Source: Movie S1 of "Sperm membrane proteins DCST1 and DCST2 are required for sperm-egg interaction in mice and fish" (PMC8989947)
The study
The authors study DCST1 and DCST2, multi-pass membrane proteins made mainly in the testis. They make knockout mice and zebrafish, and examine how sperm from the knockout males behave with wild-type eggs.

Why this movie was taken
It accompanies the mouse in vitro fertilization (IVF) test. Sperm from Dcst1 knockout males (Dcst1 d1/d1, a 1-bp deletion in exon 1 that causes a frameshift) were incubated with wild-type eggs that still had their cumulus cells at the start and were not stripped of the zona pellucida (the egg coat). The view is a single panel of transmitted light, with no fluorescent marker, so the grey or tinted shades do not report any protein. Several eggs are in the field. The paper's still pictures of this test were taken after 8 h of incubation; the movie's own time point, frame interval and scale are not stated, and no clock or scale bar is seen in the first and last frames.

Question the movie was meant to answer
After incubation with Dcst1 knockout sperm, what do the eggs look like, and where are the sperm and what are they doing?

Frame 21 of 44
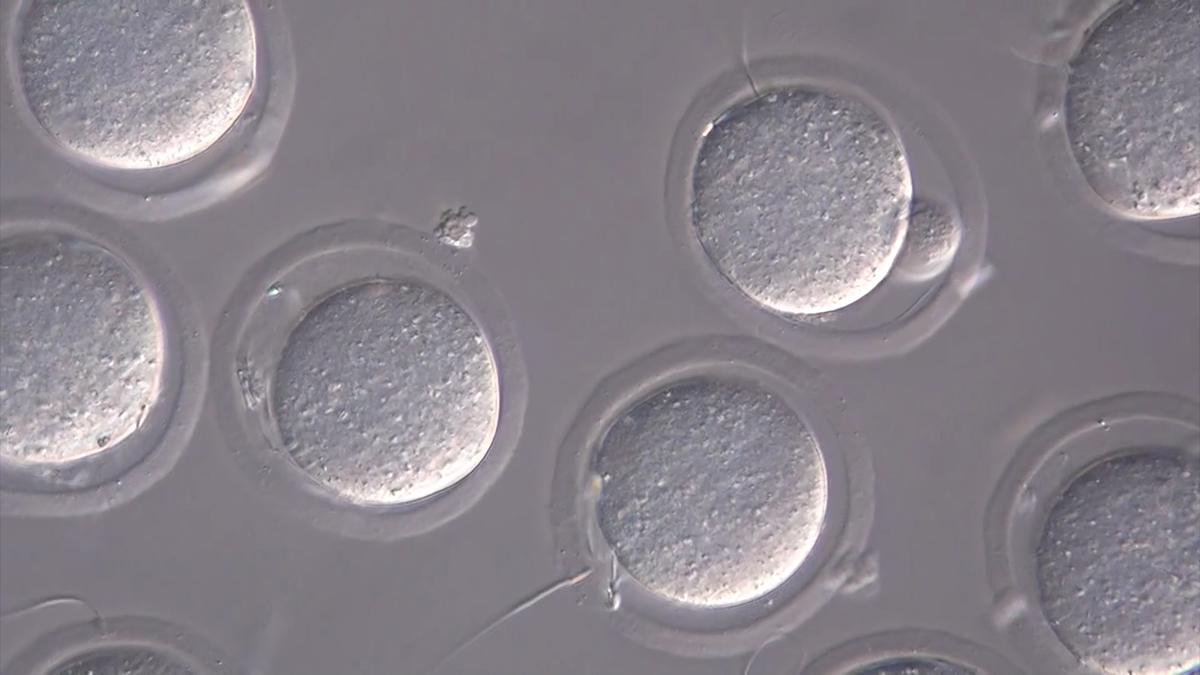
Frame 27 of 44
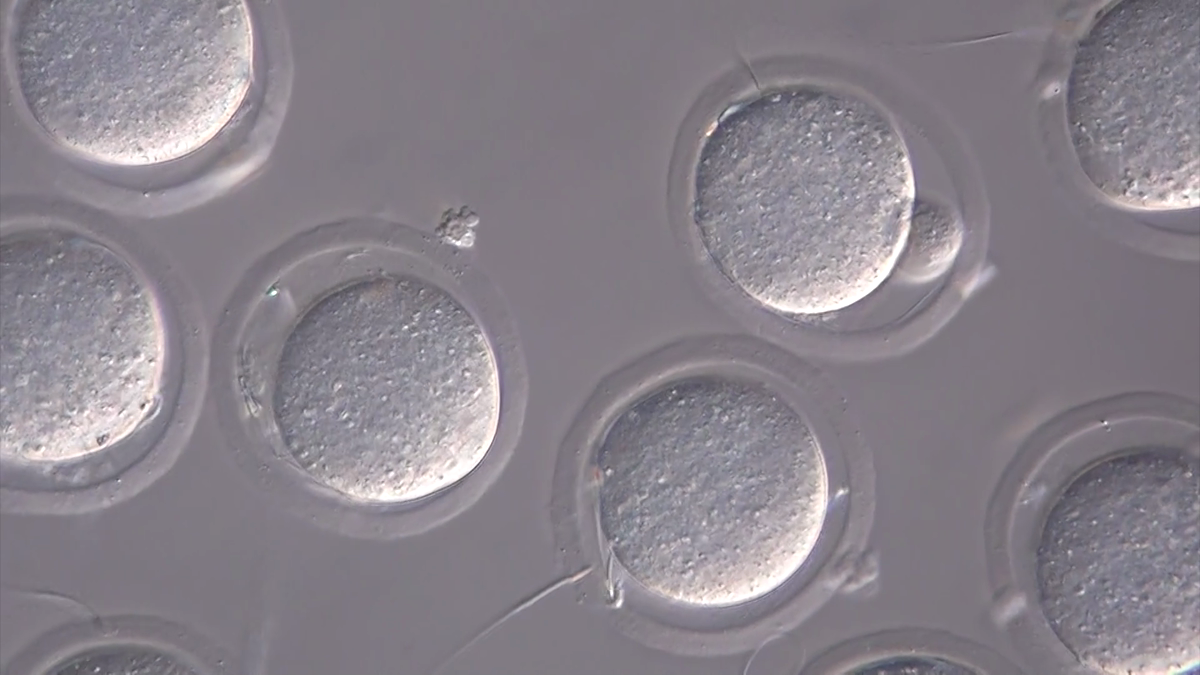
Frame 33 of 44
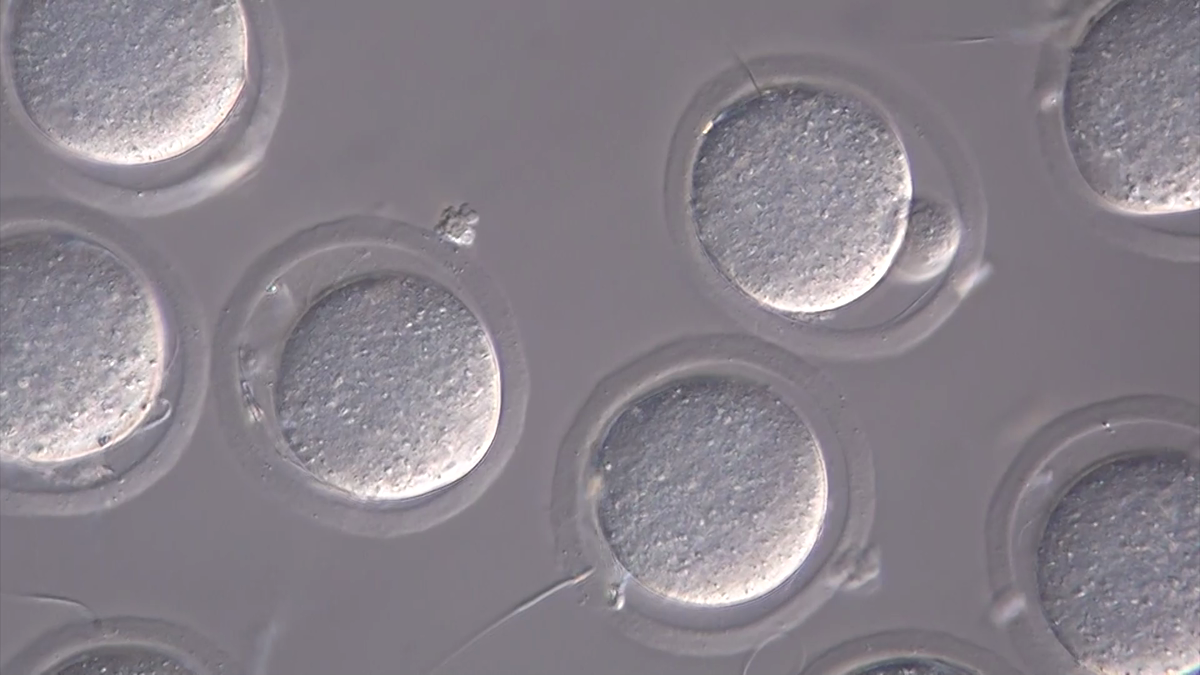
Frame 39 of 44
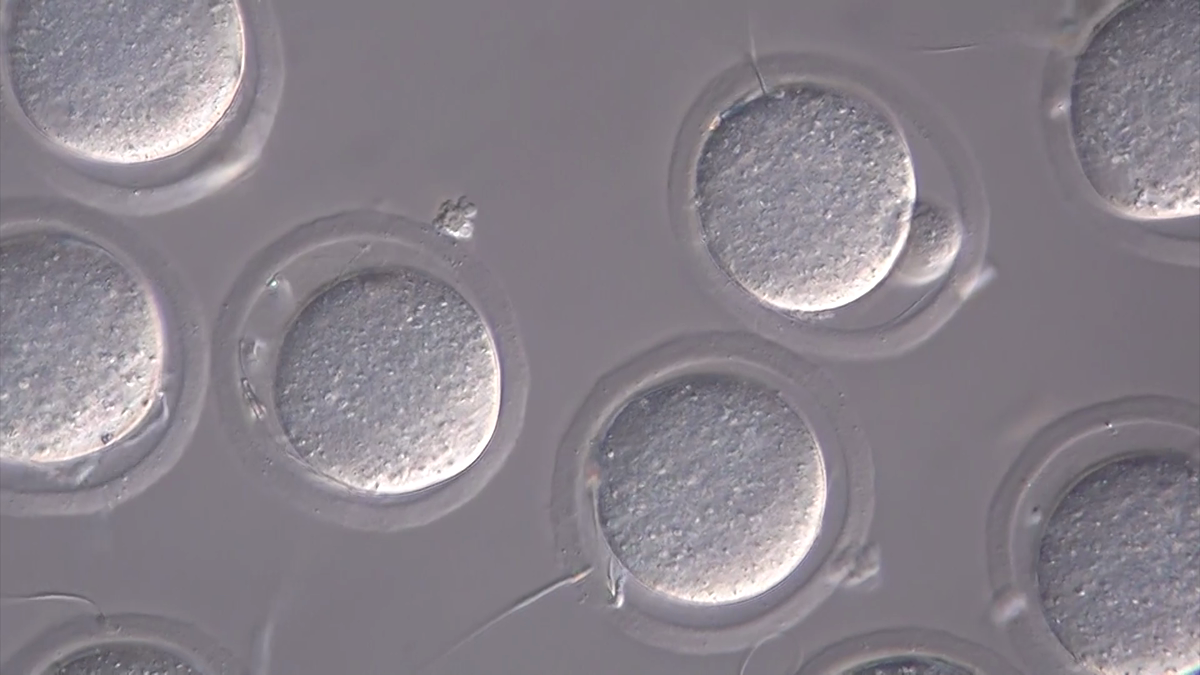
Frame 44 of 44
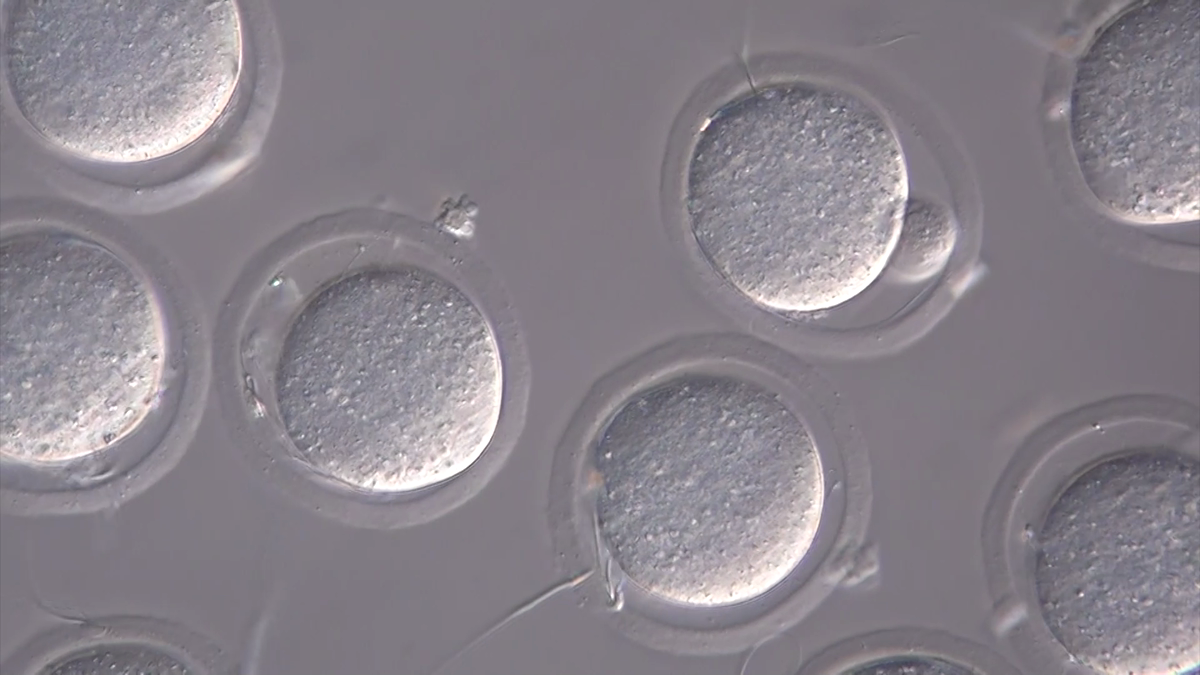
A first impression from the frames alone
A straight, fixed filament replaces moving filaments in a stretch of the perivitelline space. Seen: moving filaments and small bright points visit this arc early on (frames 2, 5, 13-14, and a long bent filament in frame 25, then short pieces in 26-27). From about frame 28 a thin straight line spans obliquely from near the egg edge toward the zona and can be found again at nearly the same place in 29-30, 33-35, 37, 39, 42 and 44, while small forms still move past it in 40-42. The earlier notes did not describe it. Established: in normal mouse IVF the tail of a fertilizing sperm stops beating around the time of membrane fusion. Inference: this could be a flagellum that stopped in view, either because the sperm ran down, because it became stuck, or, least expected for this mutant, because its head fused. A passive explanation is at least as likely: the egg is slowly rolling, which could bring an already immotile tail or a zona crease into focus. No head is resolved at its egg end.

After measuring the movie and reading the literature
A fixed thread appears beside a mouse egg
In the gap between one mouse egg and its coat, a thin straight thread appears just after a sperm sweeps past and then stays nearly still while other sperm keep moving; it may be part of a stalled sperm tail, which this movie cannot prove, and nothing shows that a sperm fused with the egg.

Sperm without DCST1 cross the egg coat but do not fertilise, so they collect in the gap between egg and coat. The first reader thought one tail there had stopped, and asked whether it had fused.

The tests that would settle this cannot be run: there is no focus stack, sperm label, dye transfer or known frame interval. What follows concerns one thread, on one egg, in one movie.

Seen: with the coat aligned, a thin oblique line joins the egg edge to the outer part of the gap. It is missing in frames 1-24, faint at 26-27, and seen to the end except when broken up by passing sperm or blur. The line score rises from a median of 4.5 to 13.1 while the mirror-angle control stays flat; nine other positions along the gap score 0.7-2.5 against 4.0-5.9 at the thread. Its angle holds in 13 of 15 late frames, with slow creep of the foot.

Two parts of the description change. Swimming sperm are not replaced; they keep passing. And a bead moves from near the egg edge in frame 28 to the thread's outer part by frame 33, with one frame lost. No head is seen at the egg end.

Untested: the cause. The thread follows a filament that sweeps this spot in frame 25, so a stalled or stuck tail is the simplest inference, at about even odds. Fixed sperm are present in the Dcst2 movie, and about a quarter of Dcst1 mutant sperm are already not motile at two hours (Fig S8). Against it, the thread has about half the contrast of three swimming tails, and continuity was not traced. The bead leaves room for a thread drawn from the egg surface. Rolling or refocusing is not excluded: egg texture is well kept from frame 24 to 27 but less from 27 to 28, when the line becomes clear. A similar onset in the Dcst2 movie is by eye only; its measurement failed. A search of the other eggs was too insensitive to give a rate.

Nothing supports fusion: no head on or entering the egg, and 0 of 97 zona-intact eggs fertilised, though rare fusion with zona-free eggs is reported (0.04 sperm per egg).

Nearest known work shows mouse sperm stopping in this gap, and a later study notes that some do so without fertilising. The source paper shows the accumulated sperm (Fig 1D) but, in what was read, not this event. At most this is one possible, unproven instance of a known behaviour with a new mutant.

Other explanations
1. A thread of egg membrane or perivitelline material with a bead, drawn out by the passing sperm (about 25%). For: weak contrast; the bead moves outward from the egg edge over frames 28-33. Against: bead lost in frame 32; it could be debris or an unrelated sperm part; material unidentified.
2. An already immotile tail rolled or refocused into view (about 20%). For: zona and egg drift about 37 px; immotile tails exist. Against: texture well kept over 24-25, 25-26, 26-27 (0.97, 0.92, 0.94), no step in sharpness, and larger changes at 5-6 and 13-14 (0.61, 0.60) brought no line. But 27-28, when the line becomes clear, falls to 0.77, so this rival is not excluded.
3. Zona crease (about 2%). Against: absent for 24 frames in the aligned zona; position and mirror-angle controls flat.
4. Tail of a fused sperm (3% or less). Against: no head or engulfment seen; 0 of 97 zona-intact eggs fertilised. Not zero: 0.04 fused sperm per zona-free egg, 73 eggs.

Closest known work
Nearest: PMC11560130 (opened, passages). Same: a mouse sperm moving in the perivitelline space in DIC stops, found still after 20 min with a contracted midpiece. Differs: labelled whole sperm, not Dcst1 mutant. Left as new: only a possible instance with Dcst1 KO sperm, 1 thread, not proven to be a tail.
PMC12894720 (opened, passages): flagellar arrest followed by head engulfment marks fusion; says some non-fertilizing sperm also become immotile in this space. Differs: heads followed, other genotype.
PMC8055269 (opened, passages): Dcst1/2 KO mouse sperm are motile and accumulate in this space (Video 1). No arrest in the passages read.
PMC13482280 (opened, passages): same accumulation in rat.
PMC4990900 (not opened, search listing only): flagellum beating and fusion.
Two searches returned nothing on a sperm-drawn egg-membrane thread.

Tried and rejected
A search of five eggs for other new fixed lines (medians of frames 9-24 and 30-44) showed none clearly, but it hardly showed the known thread either, so it gives no rate per egg. Left side of the gap: forked bright bodies stationary from the start, not this line. Line width did not separate thread from tail. Zona-right and egg-interior tracking failed early (0.07-0.39), so the top zona was used. Bead template matching before frame 29 is unreliable. S2 filament measurement was dominated by the egg edge. A check printed nothing; rerun as 13.

